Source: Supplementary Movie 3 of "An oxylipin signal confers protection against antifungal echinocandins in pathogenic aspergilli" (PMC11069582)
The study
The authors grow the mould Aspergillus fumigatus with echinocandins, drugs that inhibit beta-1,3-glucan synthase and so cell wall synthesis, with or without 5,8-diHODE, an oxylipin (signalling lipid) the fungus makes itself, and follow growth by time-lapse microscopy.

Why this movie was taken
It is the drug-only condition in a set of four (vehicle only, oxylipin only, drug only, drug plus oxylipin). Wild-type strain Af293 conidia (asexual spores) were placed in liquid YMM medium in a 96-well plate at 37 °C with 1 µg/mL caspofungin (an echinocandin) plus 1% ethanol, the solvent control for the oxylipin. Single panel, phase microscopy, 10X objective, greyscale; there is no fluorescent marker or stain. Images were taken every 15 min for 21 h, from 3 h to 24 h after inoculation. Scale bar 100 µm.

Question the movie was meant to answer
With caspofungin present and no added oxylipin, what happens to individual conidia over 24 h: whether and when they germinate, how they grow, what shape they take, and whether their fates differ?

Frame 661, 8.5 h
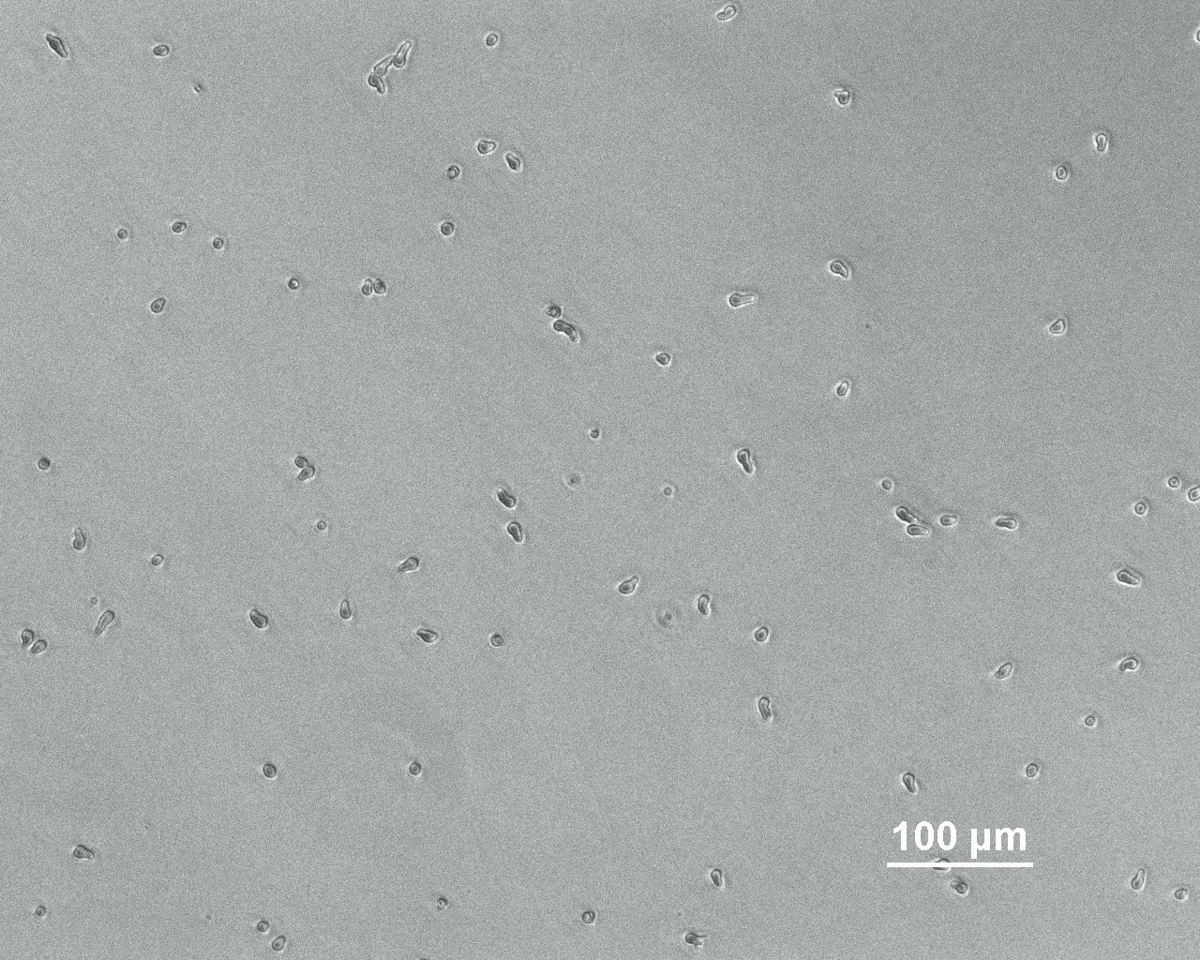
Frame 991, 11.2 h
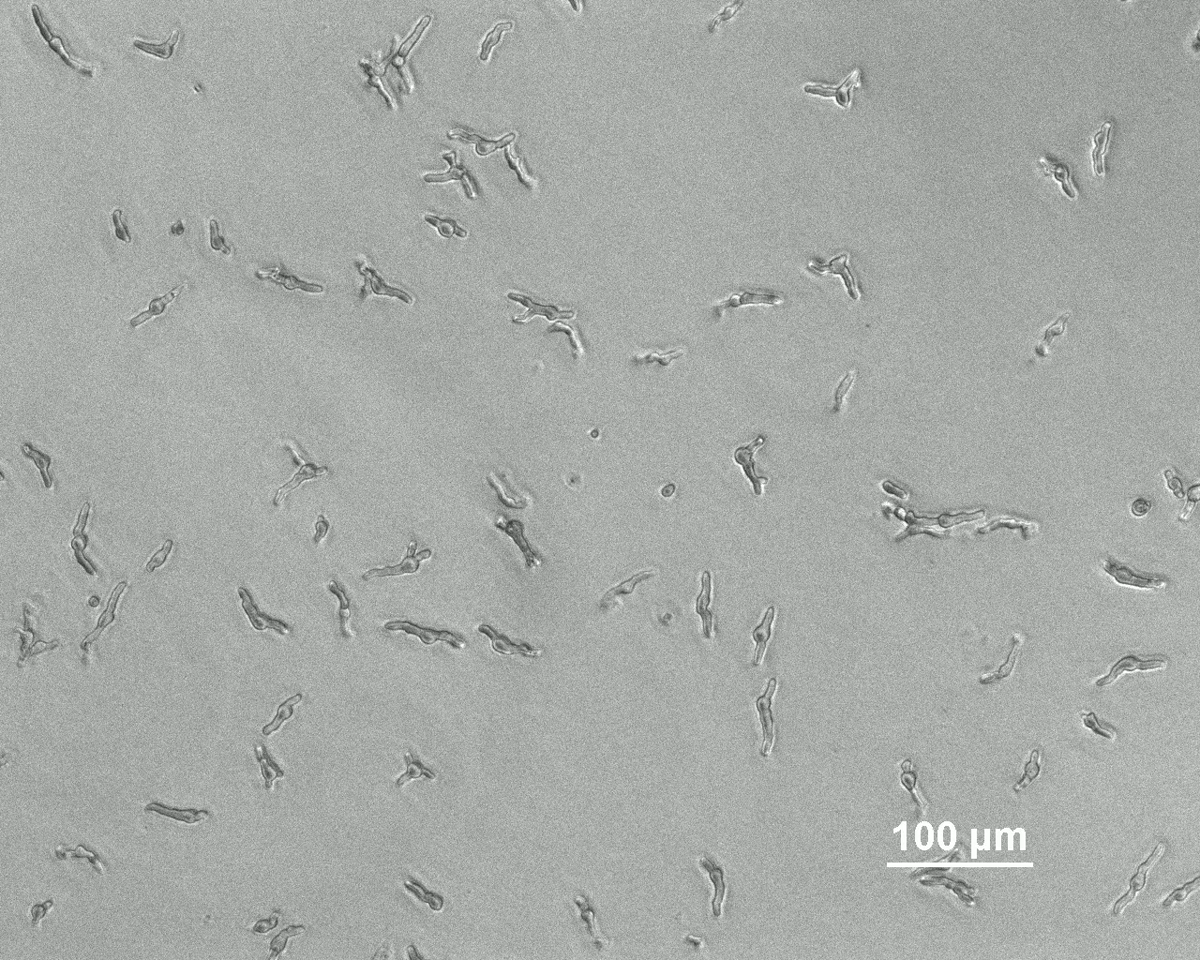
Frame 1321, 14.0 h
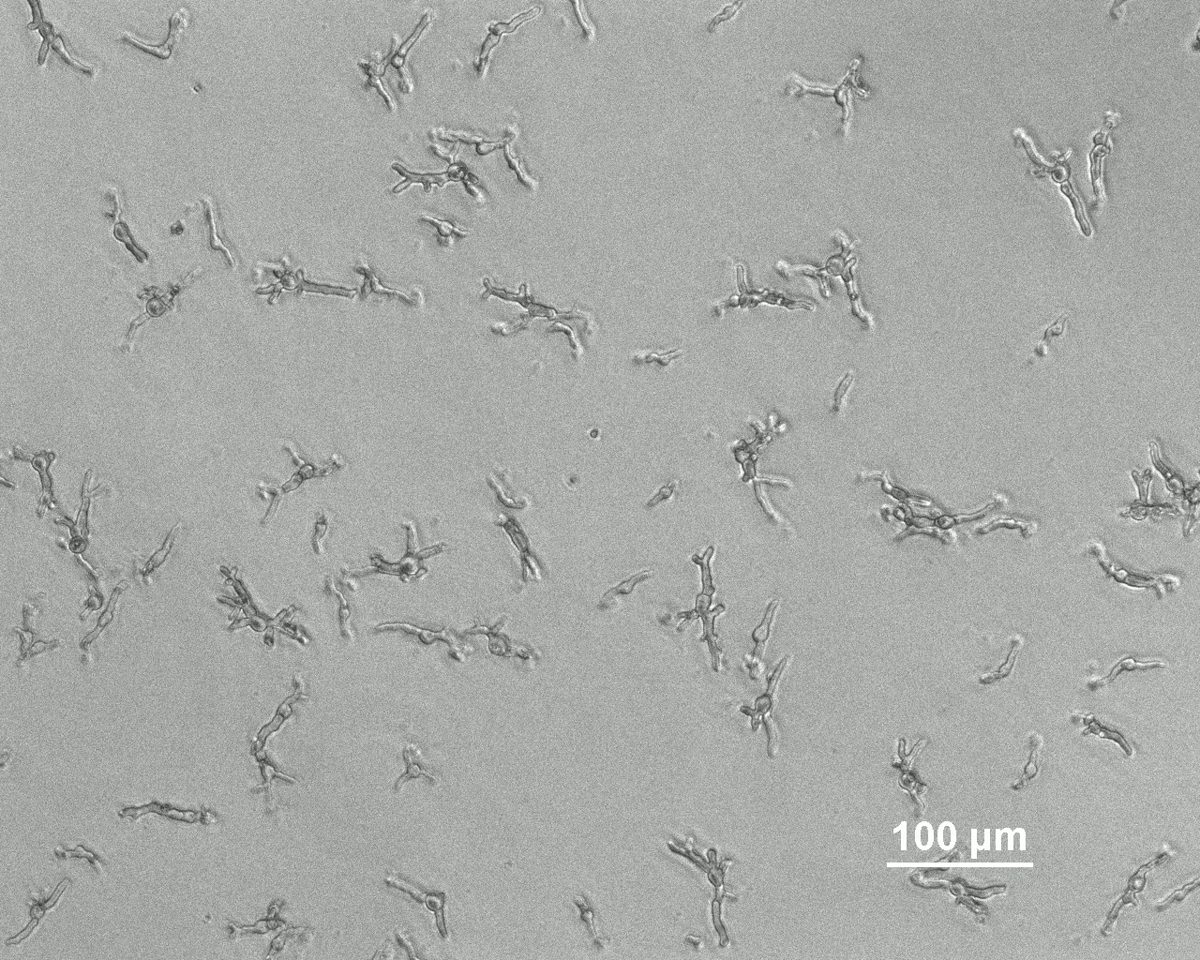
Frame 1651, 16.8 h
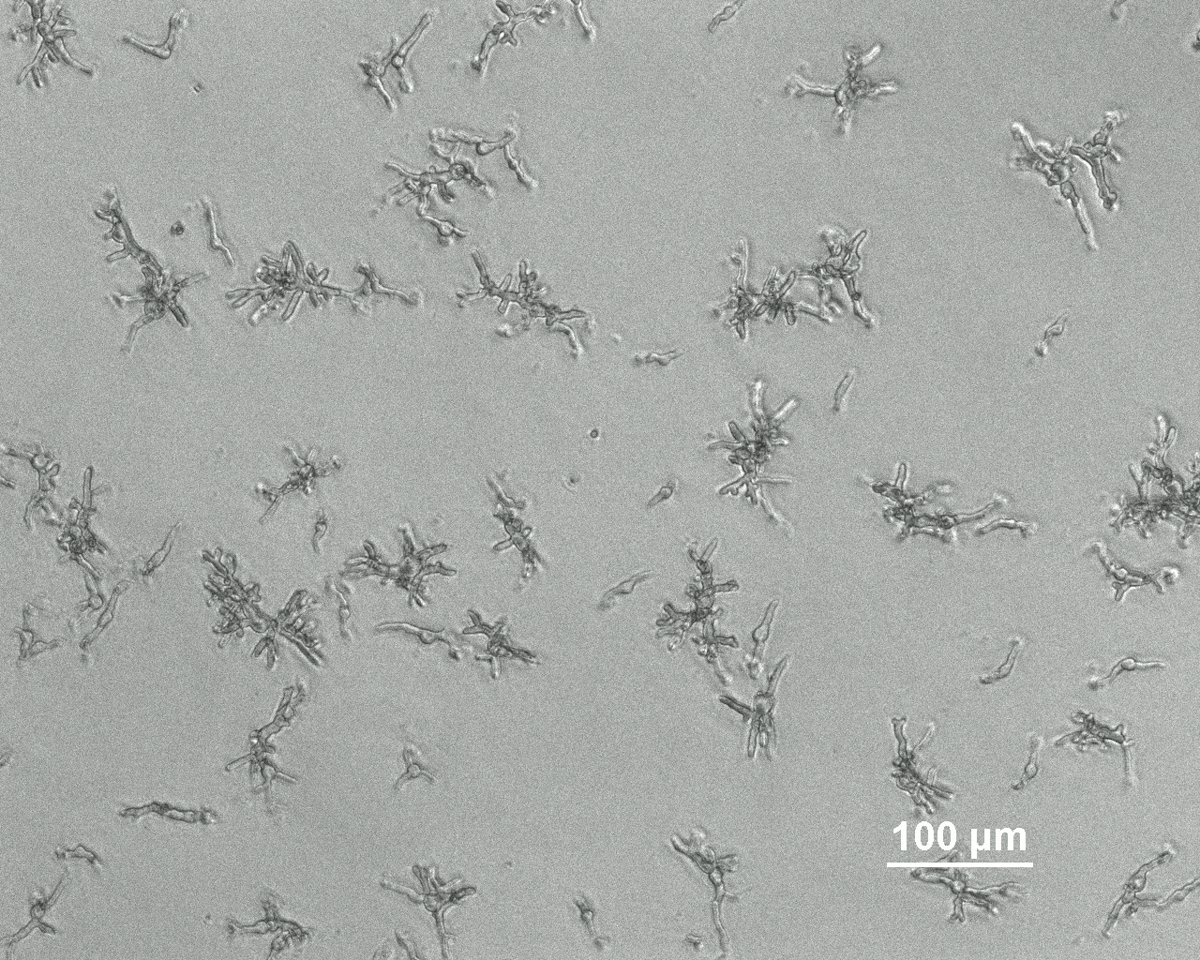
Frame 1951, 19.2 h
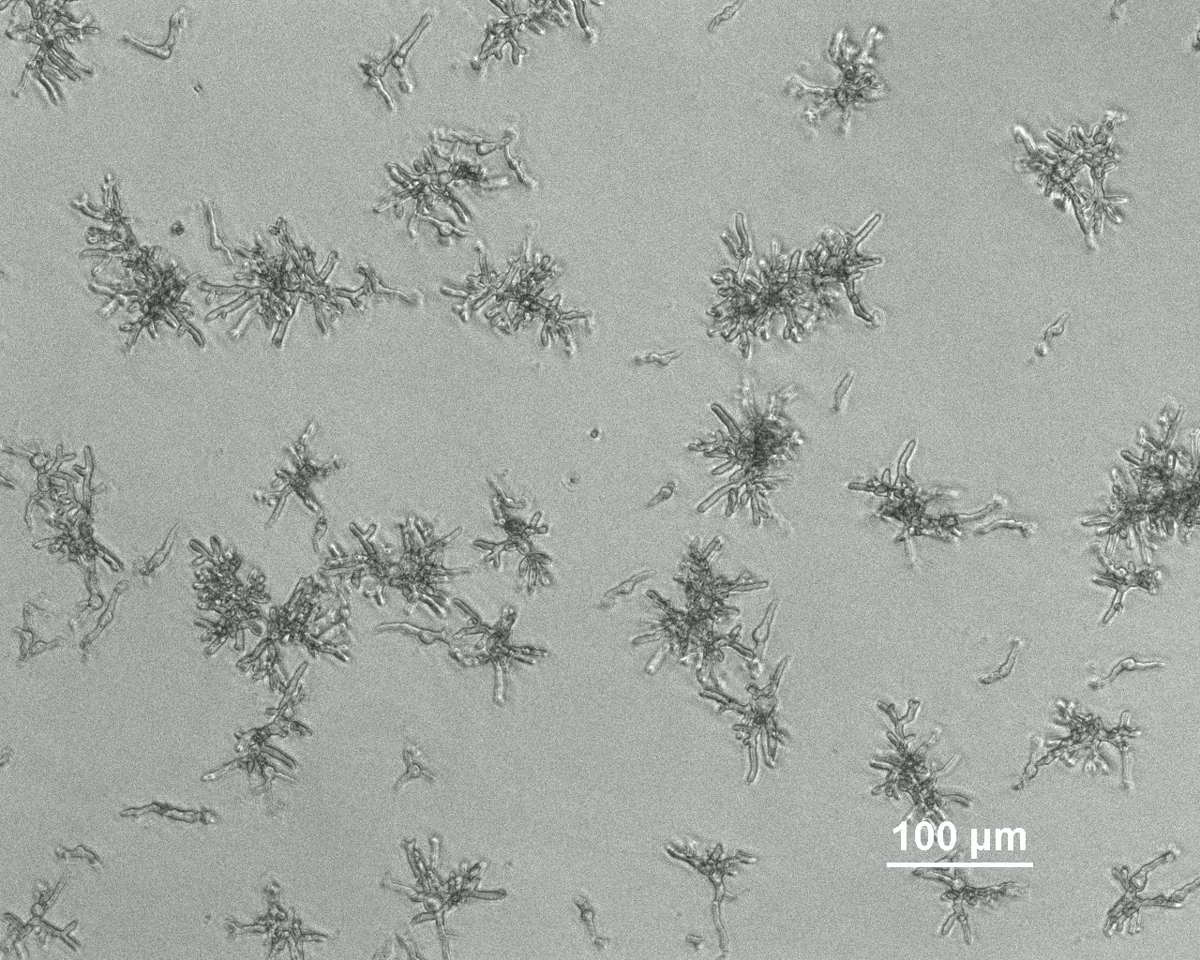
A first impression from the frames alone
Whole-cell emptying gives way to one-compartment loss with a sharp border, suggesting a race between septation and first tip failure. Frames: early events empty entire small germlings. From about 12 h several losses stop at a sharp border by the spore body or within an arm; one germling loses an arm at 12.0 h and the rest at 13.0 h, while another sprouts from a dark spore body after its arms pale. Late losses (20.25 h, 23.25 h) are also confined. Established: septa and septal plugging limit echinocandin damage. Inference: fate may be set by whether a sealed septum exists before the first burst. Septa are not resolved here.

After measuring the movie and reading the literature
Burst germlings survive if one part stays sealed
Under caspofungin 16 of 38 followed Aspergillus germlings emptied completely at the first burst and died, while 22 lost only a part and 20 of those regrew; the source paper already suggests that early cross-walls decide this.

Two limits come first: no septum can be seen in this movie, so the proposed cause is untested, and the change over time is weak.

When caspofungin bursts a growing tip of Aspergillus fumigatus, does the whole young fungus die or only a part? I followed 38 germlings at 15-min steps. In 16 the first visible loss emptied everything, and none regrew. In 22 the first loss was partial, and 20 went on growing. That contrast is partly built in, since only a living remnant can regrow. In seven partial cases examined closely the pale zone ends abruptly near the spore. Brightness profiles confirm this cleanly in two of four drawn (23 and 41); several others are blurred by halo. In three cases (9, 35, 41) the spore body stayed dark after its arms paled, then sprouted.

The reader's sequence, whole first and partial later, is only a shift in odds. Partial losses made up 3/9 before 11 h, 5/9 in the next hour and 14/20 from 12 h. The trend is p about 0.05 by ranks, 0.10 with the clearest cases and 0.13-0.19 by bins. Whole-emptying germlings were smaller but not younger, and neither time nor size stands out when fitted together. One long germling emptied whole.

The pattern repeats in the one other drug-only movie, strain CEA10: about 20 whole losses and 8 partial, the partial ones later (p=0.004), with 5 of 8 growing on. No emptied germling appeared in 17 vehicle strips to 13 h, nor whole emptying in 18 drug-plus-oxylipin strips.

The best explanation is that loss stops at a sealed septum (about 80%). Whether whole losses mostly mean that no septum had yet formed is a toss-up (50%), against unsealed septa or bursts in every compartment.

The idea is not new. The source paper's Discussion says the drug likely kills germlings by lysing tips before the first septum or by lysing all compartments of hyphae with few septa. Its survival figures count complete lysis only. Septation mutants make the case genetically (PMC8376064), and germlings without septa are reported never to regrow after lysis (PMC12884456). What remains is a count of first-loss types and a few spore bodies acting as refuge. A septum marker followed before the first lysis would decide; equal septum status in survivors and non-survivors would refute it.

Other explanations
1) Septum present but unsealed, or all compartments bursting within one 15-min interval. For: germling 29, wholes up to 13.25 h, no age difference; the source paper itself offers multi-compartment lysis. Against: wholes are smaller on average. About 35% as the main cause of whole losses. Untested.
2) Differences in wall strength or growth rate: could set who bursts and when, and would fit a weak time trend; does not alone explain a border. About 10%. Untested.
3) Spore body only looks dark (thick or gelled) without a septum. Against: spore bodies in 8, 12, 28 and 34 pale, and retained ones sprout. Under 5%.
4) Focus, settling or halo. Does occur (main germling 3; Movie 7 a10 dims at 13.5 h yet grows) and made 4 of 9 profiles unclear; cannot explain permanent arrest, and 0/17 vehicle strips show emptying. Under 5%.

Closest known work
PMC11069582 (opened; source): same movie and same explanation, offered as likely; partial losses not counted.
PMC8376064 (opened, passages): A. fumigatus with echinocandin; parent germlings at 12 h are all alive or have dead tips with living subapical parts, septation mutants are all-or-none. Same logic with genetic evidence; differs as stained endpoint, not first loss followed in single germlings.
PMC12884456 (opened, passages): live imaging with caspofungin; germlings lacking septa did not regrow after lysis (data not shown), and growth re-entered a lysed mother-spore compartment from a septum. Differs: mainly hyphae in microfluidics.
PMC10964416 and PMC5345055 (opened, passages): septation control; Woronin bodies and caspofungin sensitivity (cited there). PMC13321839 (opened, passages): germling-killing counts, no match found. PMC8809332: abstract opening only. PMC5610538: could not be opened.
Left as new: only the counts of first-loss type and a few spore bodies acting as the surviving part.

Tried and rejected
A sharp time switch: rejected, ranges overlap almost fully. Age since germination as predictor: p=0.19. Time independent of size: not shown (joint fit). Time bins: p=0.13 and 0.19. Automatic masks: four merged neighbours or the scale bar and were dropped. A contrast ratio separated the groups (0.84 vs 0.95) but on events already chosen by eye. Profiles: 4 of 9 unclear. Late confined losses: unreadable. Correction to my first draft: the middle time bin is 5/9, and bins sum to 38. Blind rescoring was not done. Each movie is one field, so p values cover germlings in one field only.

